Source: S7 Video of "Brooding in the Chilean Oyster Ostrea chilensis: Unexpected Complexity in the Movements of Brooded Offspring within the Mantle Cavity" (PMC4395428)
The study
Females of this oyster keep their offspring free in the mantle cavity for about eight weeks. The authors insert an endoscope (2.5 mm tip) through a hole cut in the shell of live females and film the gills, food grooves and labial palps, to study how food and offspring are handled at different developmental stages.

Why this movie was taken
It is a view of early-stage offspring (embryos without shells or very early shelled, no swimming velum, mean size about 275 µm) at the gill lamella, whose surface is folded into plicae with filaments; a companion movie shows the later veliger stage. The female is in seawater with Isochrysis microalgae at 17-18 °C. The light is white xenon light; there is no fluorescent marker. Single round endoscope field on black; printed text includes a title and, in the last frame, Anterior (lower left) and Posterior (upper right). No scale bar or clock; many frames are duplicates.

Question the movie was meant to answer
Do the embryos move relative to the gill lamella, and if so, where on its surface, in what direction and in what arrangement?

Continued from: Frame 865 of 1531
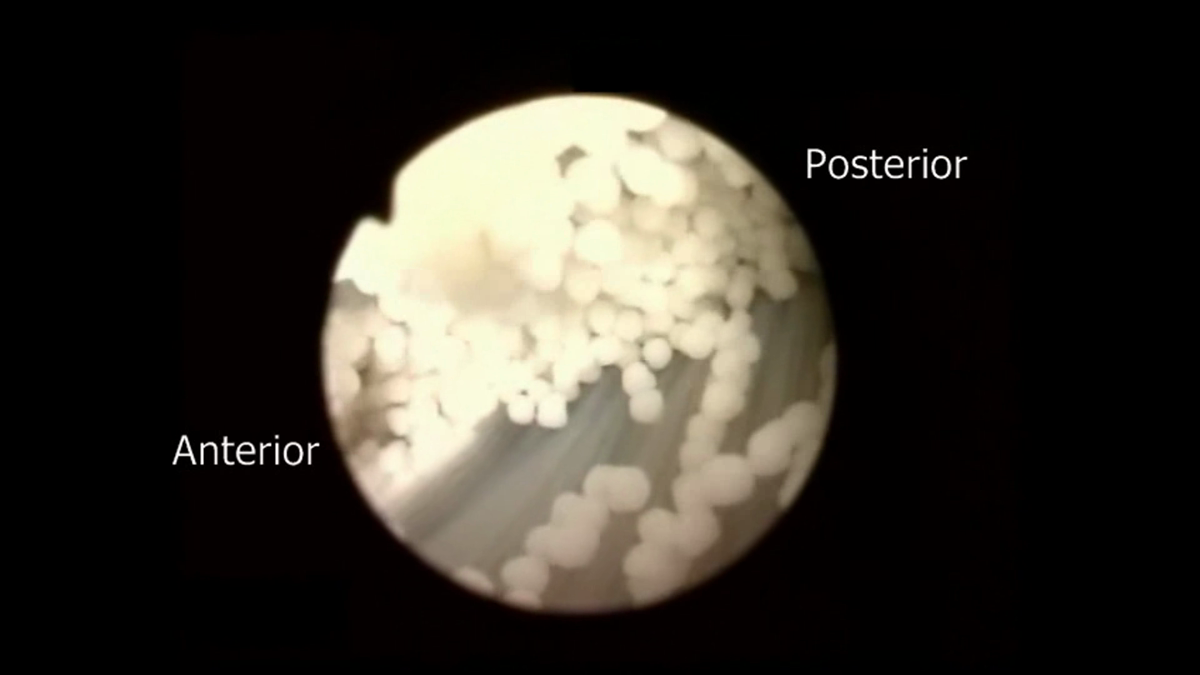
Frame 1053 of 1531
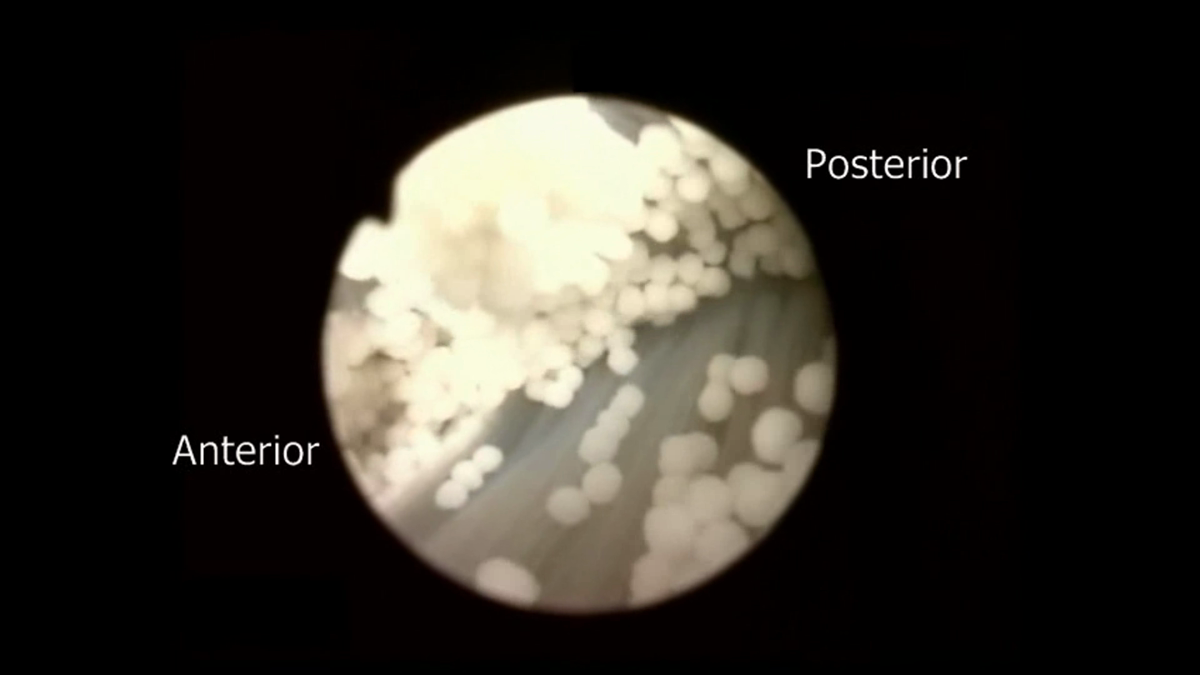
The lamella is taking embryos off the brood margin as short, separate trains, and supply to the posterior file has lapsed. That file detaches from the brood and its rear moves ventrally by roughly two embryo diameters. Nothing fills in directly behind except a pair that follows late, so a band of bare plicae opens. Farther ventrally the file merges into a broad clump of larger, blurred embryos, some lying over several plicae and some newly entering from the posterior side. The clump could be a pile-up at the end of the trough, but its blur and newcomers suggest that much of it hangs in the water above. One embryo from its edge even moves dorsally, against the file, by about two diameters and meets the trailing pair.

New recruitment shifts anteriorly. The small cluster that had hardly advanced splits, gains an embryo and becomes a row of three, closing on a nearly stationary pair ahead. Another trio leaves the margin and travels steadily along its fold by about two diameters. With no brood touching it from behind, this trio favours maternal cilia over pushing from the mass.

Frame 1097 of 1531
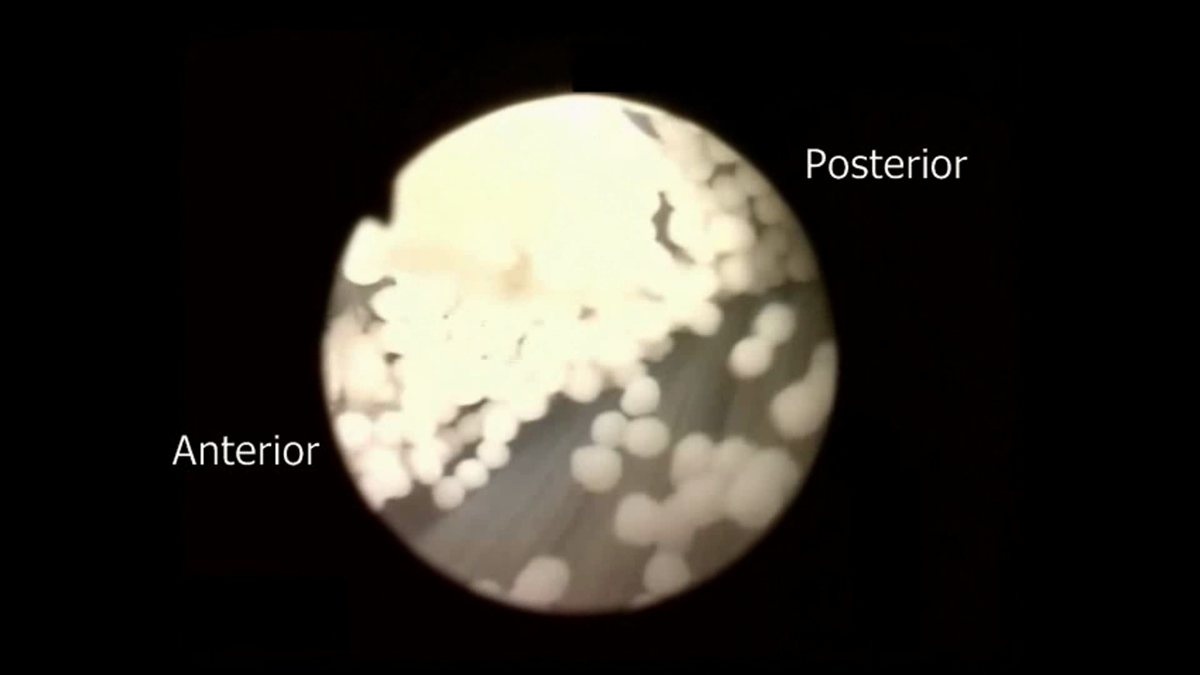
The female's transport splits by layer: embryos in contact with the plicae creep or stall, while others shift quickly above them. The row of three moves ventrally by less than one diameter and meets the stationary pair, forming a chain of five. The anterior trio also advances less than one diameter, and a single embryo detaches behind the chain. Contact with maternal cilia therefore does not ensure steady travel.

Larger, blurred embryos on the posterior and ventral side rearrange constantly, and some pass close beside the chain without moving it. They are probably suspended in mantle-cavity water.

In the last part of the interval a surge sets in. Movement of the loose embryos builds up severalfold over a few images, mostly posteriorly, while the folds hold their place. The brood's bright upper layer slides posteriorly over its own posterior gap, narrowing it to a slit, and embryos cover the anterior trio. The surge then breaks the chain into a loose group of four. A rise this rapid and this wide probably comes from water driven by a shell or gill movement rather than from cilia, and it runs against the anterior groove traffic seen earlier.

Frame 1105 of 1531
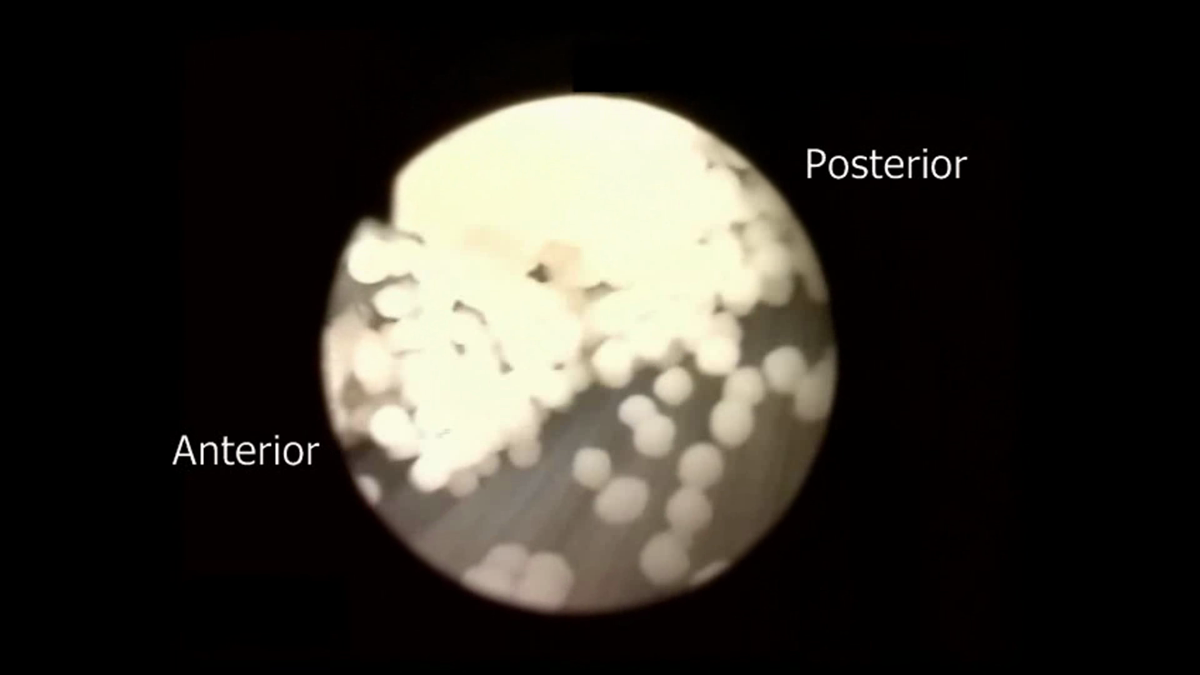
A posterior surge is now sweeping the loose embryos, at its fastest. The brood's upper layer and the embryos over the lamella shift by roughly half a diameter or more from one fresh image to the next, mostly posteriorly, and those over the lamella also shift dorsally. The brood's far anterior tongue draws back from the plicae with them. This is several times faster than the ventral files travelled, and it involves embryos at every level above the gill, so moving water is a likelier cause than cilia; a partial shell closure could produce it, though no shell is in view. The movie shows each image for about four frames throughout, so the stillness between jumps is not a pause in the animal.

The folds hold their place, so embryos, not the endoscope, are moving. The broad posterior-ventral clump gives way to a file of about six running obliquely from the posterior side toward the ventral edge. These embryos look smaller and sharper than the blurred ones before, so they probably lie closer to the plicae, but whether suspended embryos settled or others replaced them is unresolved. Near the brood, the group of four gives way to singles and pairs. Alignment that appears during a surge need not mean ciliary grip.

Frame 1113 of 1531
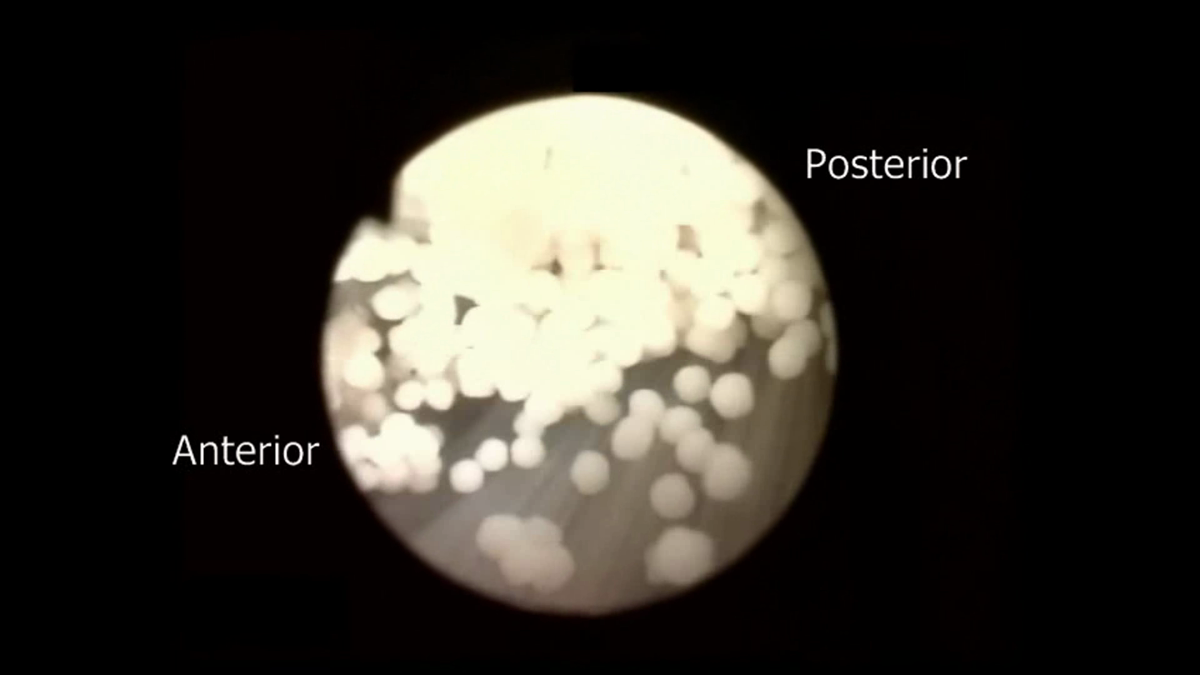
The posterior surge still moves the loose embryos but is weakening, and embryos in contact with the gill resist it. The brood's anterior tongue is carried posteriorly, baring plicae behind it. In the cleared space a compact clump of about eight enters from the anterior limit of the view and moves posteriorly and dorsally, the same way as the brood. It therefore came from gill farther toward the palps, so the water is bringing back embryos from the anterior side.

A pair uncovered between brood and clump barely moves while the clump arrives, and one embryo farther posterior stays on its fold throughout. A current sweeping everything along would not spare these, so they are probably held by contact with the gill, or sit in the slow water close to its surface.

The oblique file of about six has dissolved into a loose cluster with singles, so its alignment was short-lived and may have been chance. No guided ventral train is visible.

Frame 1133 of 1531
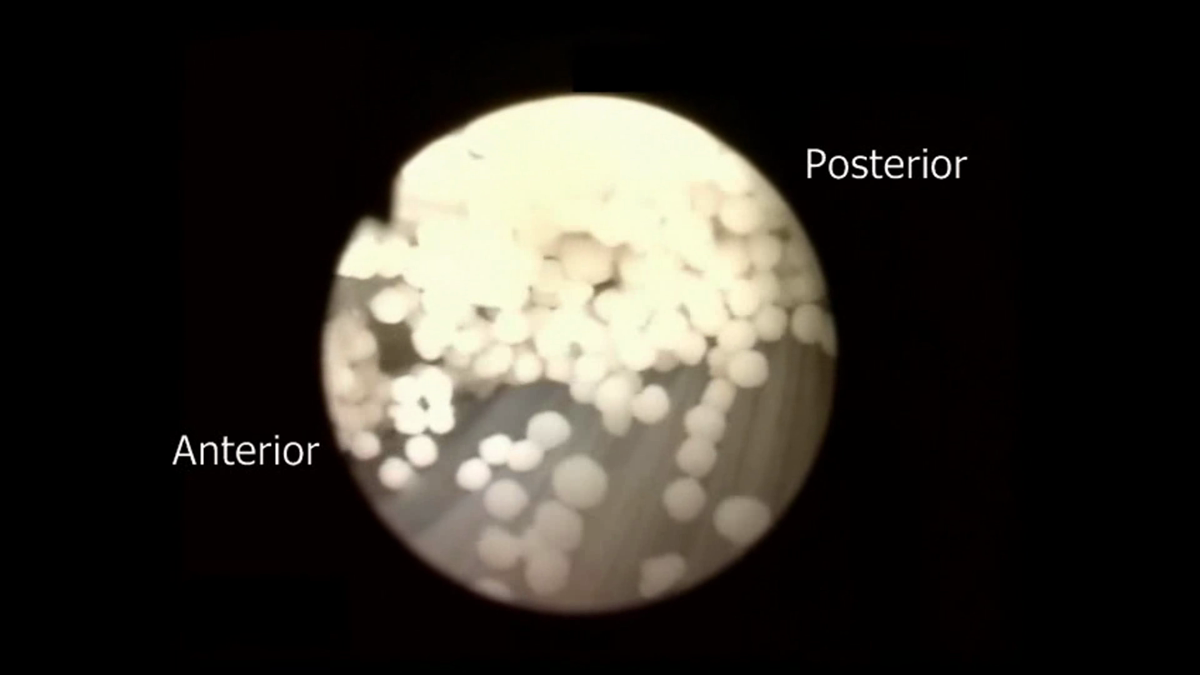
The brood's exposed layer is still sliding posteriorly, more slowly now, against the earlier anterior conveyor, while embryos on the lamella beside it hold still. A pair at the anterior brood margin moves posteriorly by about three diameters, and the compact clump moves dorsally and posteriorly by about one to two, opening into a ring of about six and leaving two embryos behind. The folds and a row of three barely shift, ruling out endoscope drift. The moving embryos probably lie in a layer above the plicae, pushed by water or by shell movement rather than by groove cilia, which are hidden here.

On the posterior side, a file of about five assembles along a fold from the brood margin. Its leader then hardly advances, so over this short interval the plicae align these embryos without visibly transporting them. Large blurred embryos still rearrange ventrally, probably suspended.

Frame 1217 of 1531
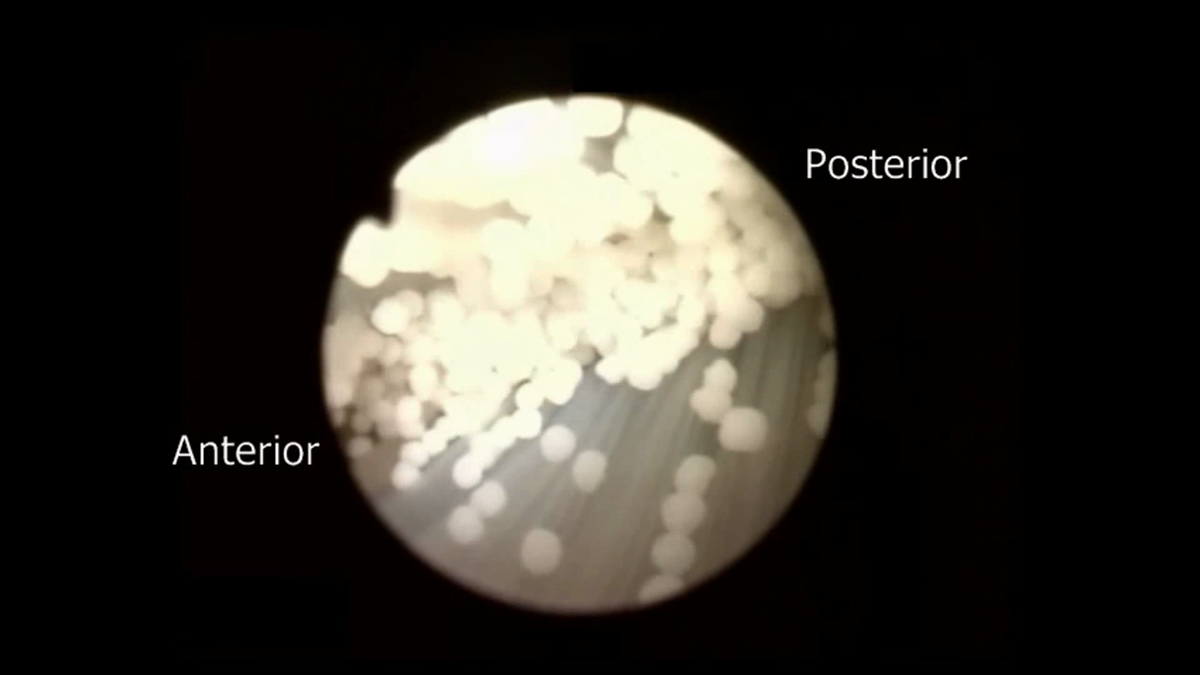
The lamella is again carrying embryos ventrally along its folds, and the posterior file now behaves as a true train. Its embryos advance about two diameters together, gradually and in order, and pull clear of the brood, leaving bare fold behind. It keeps moving after losing contact with the mass, so pushing from behind cannot be sustaining it; trough cilia probably are. A short group follows on the same side, so recruitment continues in bursts.

The traffic also runs the other way. Early on, several larger embryos over the middle of the lamella move dorsally, across the train's direction of travel, and merge into the brood margin, as does the ring. They probably ride in the water above the plicae, so the brood regains some embryos while the troughs take others away. The brood's posterior slide fades and stops during the second half, after which its anterior margin spreads ventrally over bare plicae and ends as two short rows along the folds.

Coupling still varies: two separate embryos nearer the middle creep ventrally by roughly one to two diameters, while the leading embryo of the row of three nearly holds its place as others collect behind it. The blurred ventral clump leaves view ventrally.

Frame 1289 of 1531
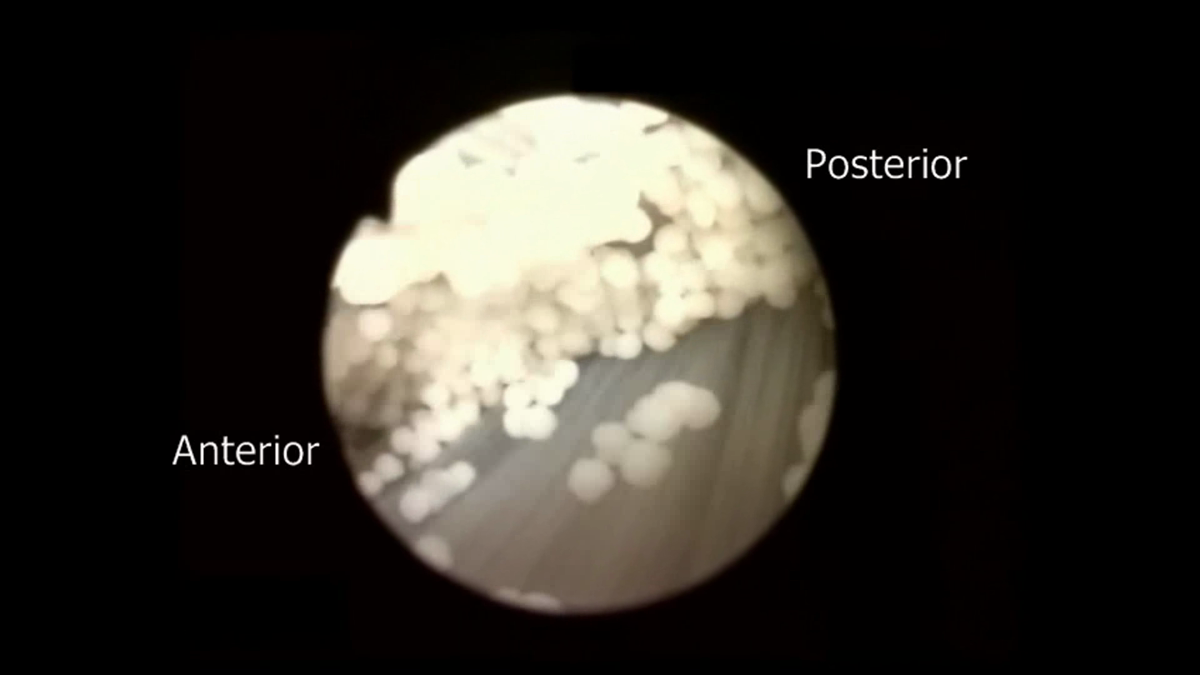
The lamella is still carrying embryos ventrally at its anterior end, while on the posterior side embryos lift off and return to the brood. A short anterior row slides gradually along its fold by about two embryo diameters, and its rear breaks away from the brood. The embryos ahead keep a similar course, so trough cilia probably drive this traffic rather than pressure from the mass.

On the posterior side the advancing train comes apart as its embryos swing dorsally in a blurred string, and at least one reaches the brood margin and joins it. The rest, with the short group behind, settle into a new file of about four that moves ventrally by about half a diameter. At the very end this file too is pulled dorsally over a couple of images and becomes an oblique cluster of about six, together with neighbours beside it. Embryos can thus be carried out along a trough and brought back through the water above it, probably by a local eddy. A large, blurred single drifting dorsally and posteriorly by over a diameter fits the same flow.

Two embryos that had been creeping ventrally barely advance, and one shifts posteriorly, so their ciliary contact is doubtful. The posterior brood margin draws back dorsally, baring plicae.

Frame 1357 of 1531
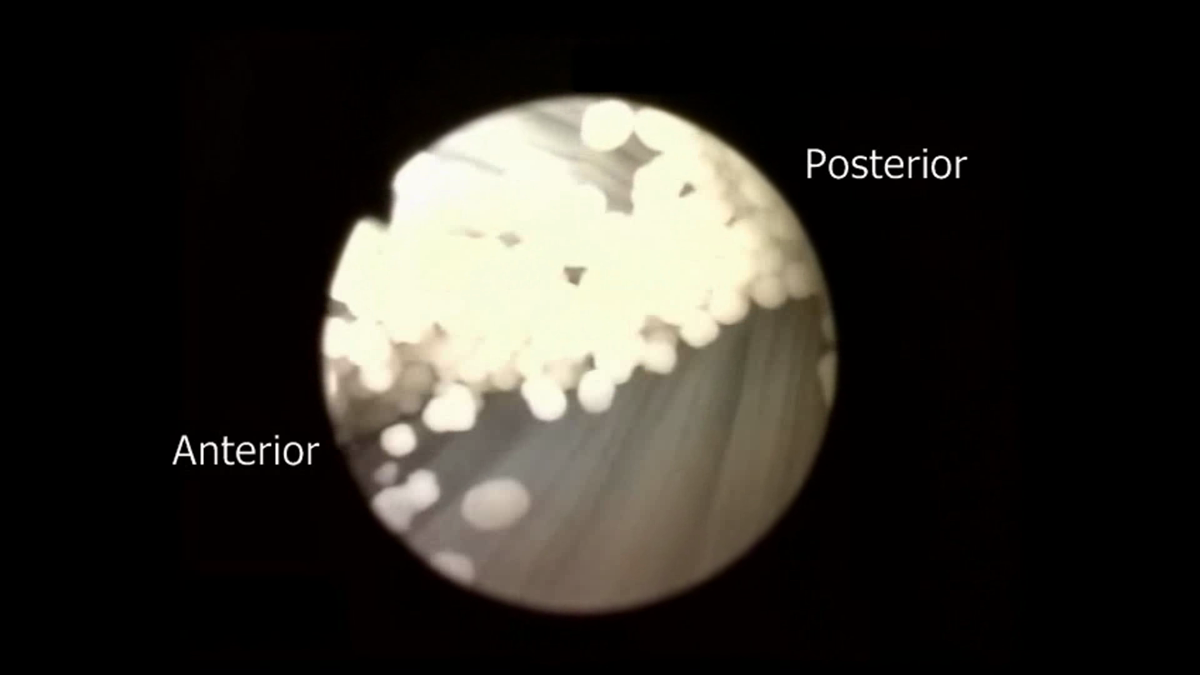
Water movement now returns embryos from the lamella to the brood, and the posterior plicae end almost clear. The oblique cluster rises dorsally, touches the brood margin and is swept posteriorly along it. Large blurred embryos follow from the ventral side, crossing the folds dorsally and posteriorly to the edge of view; they repeat the earlier single's course against the trains, strengthening the case for a flow in the mantle-cavity water. Three embryos arrive quickly from the anterior side, stop across neighbouring folds near the brood margin, hold their place for a time and are then absorbed into the margin. Only a short anterior row still creeps ventrally, by about one diameter, before I lose its identity.

The brood itself slides posteriorly in two bursts, early and late in the interval, by up to about half a diameter per image. Its brighter layer, probably nearer the endoscope, spreads over dimmer embryos, while bare, ridged gill opens along its posterior dorsal side. The brood therefore behaves as a loose, layered mass rather than one anchored to the gill. Since brood, suspended embryos and newcomers share a direction, a water surge, perhaps from shell movement, is a better cause than shifting neighbours.

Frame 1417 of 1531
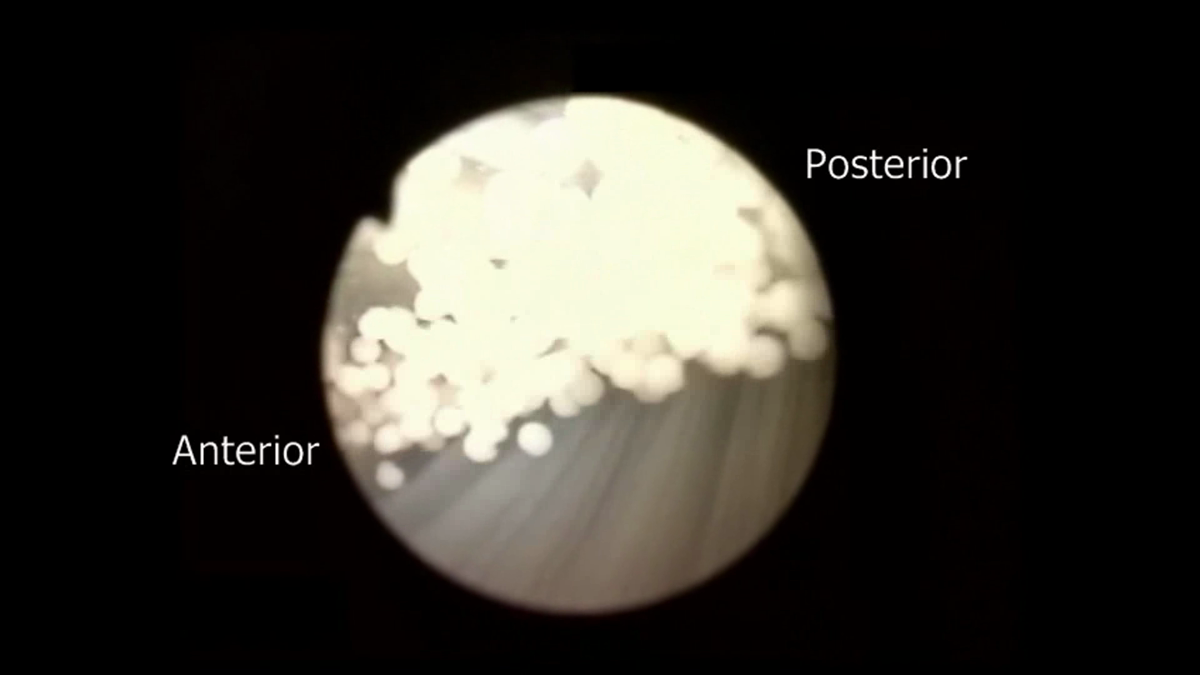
The water now reverses: the brood is refilled from its posterior side and spreads anteriorly, while export onto the lamella has almost stopped. The embryos left at the anterior end of the lamella are swept anteriorly out of view. A group of about three then enters from the posterior side and crosses the whole lamella anteriorly within a few images, at first by about four diameters from one image to the next, before reaching the anterior brood margin. Motion blur shows the speed is real and far beyond the groove's pace. None of them enters a trough on the way, so ciliary capture probably fails in fast flow.

The bright layer first loosens, opening gaps that expose ridged gill dorsally. A denser mass then gathers posteriorly and extends anteriorly, closing those gaps. The folds keep their place, so the embryos are moving over the gill. The direction agrees with the anterior dorsal conveyor, but the mass looks several embryos deep and its leading part is blurred, probably raised above the plicae and moving fast, so water rather than groove cilia probably carries most of it.

The ventral plicae end up nearly bare. The brood margin advances ventrally by roughly an embryo diameter or more, as a broad front rather than in trough-guided trains. Crowding at the margin is therefore not enough to start a ventral file at once.

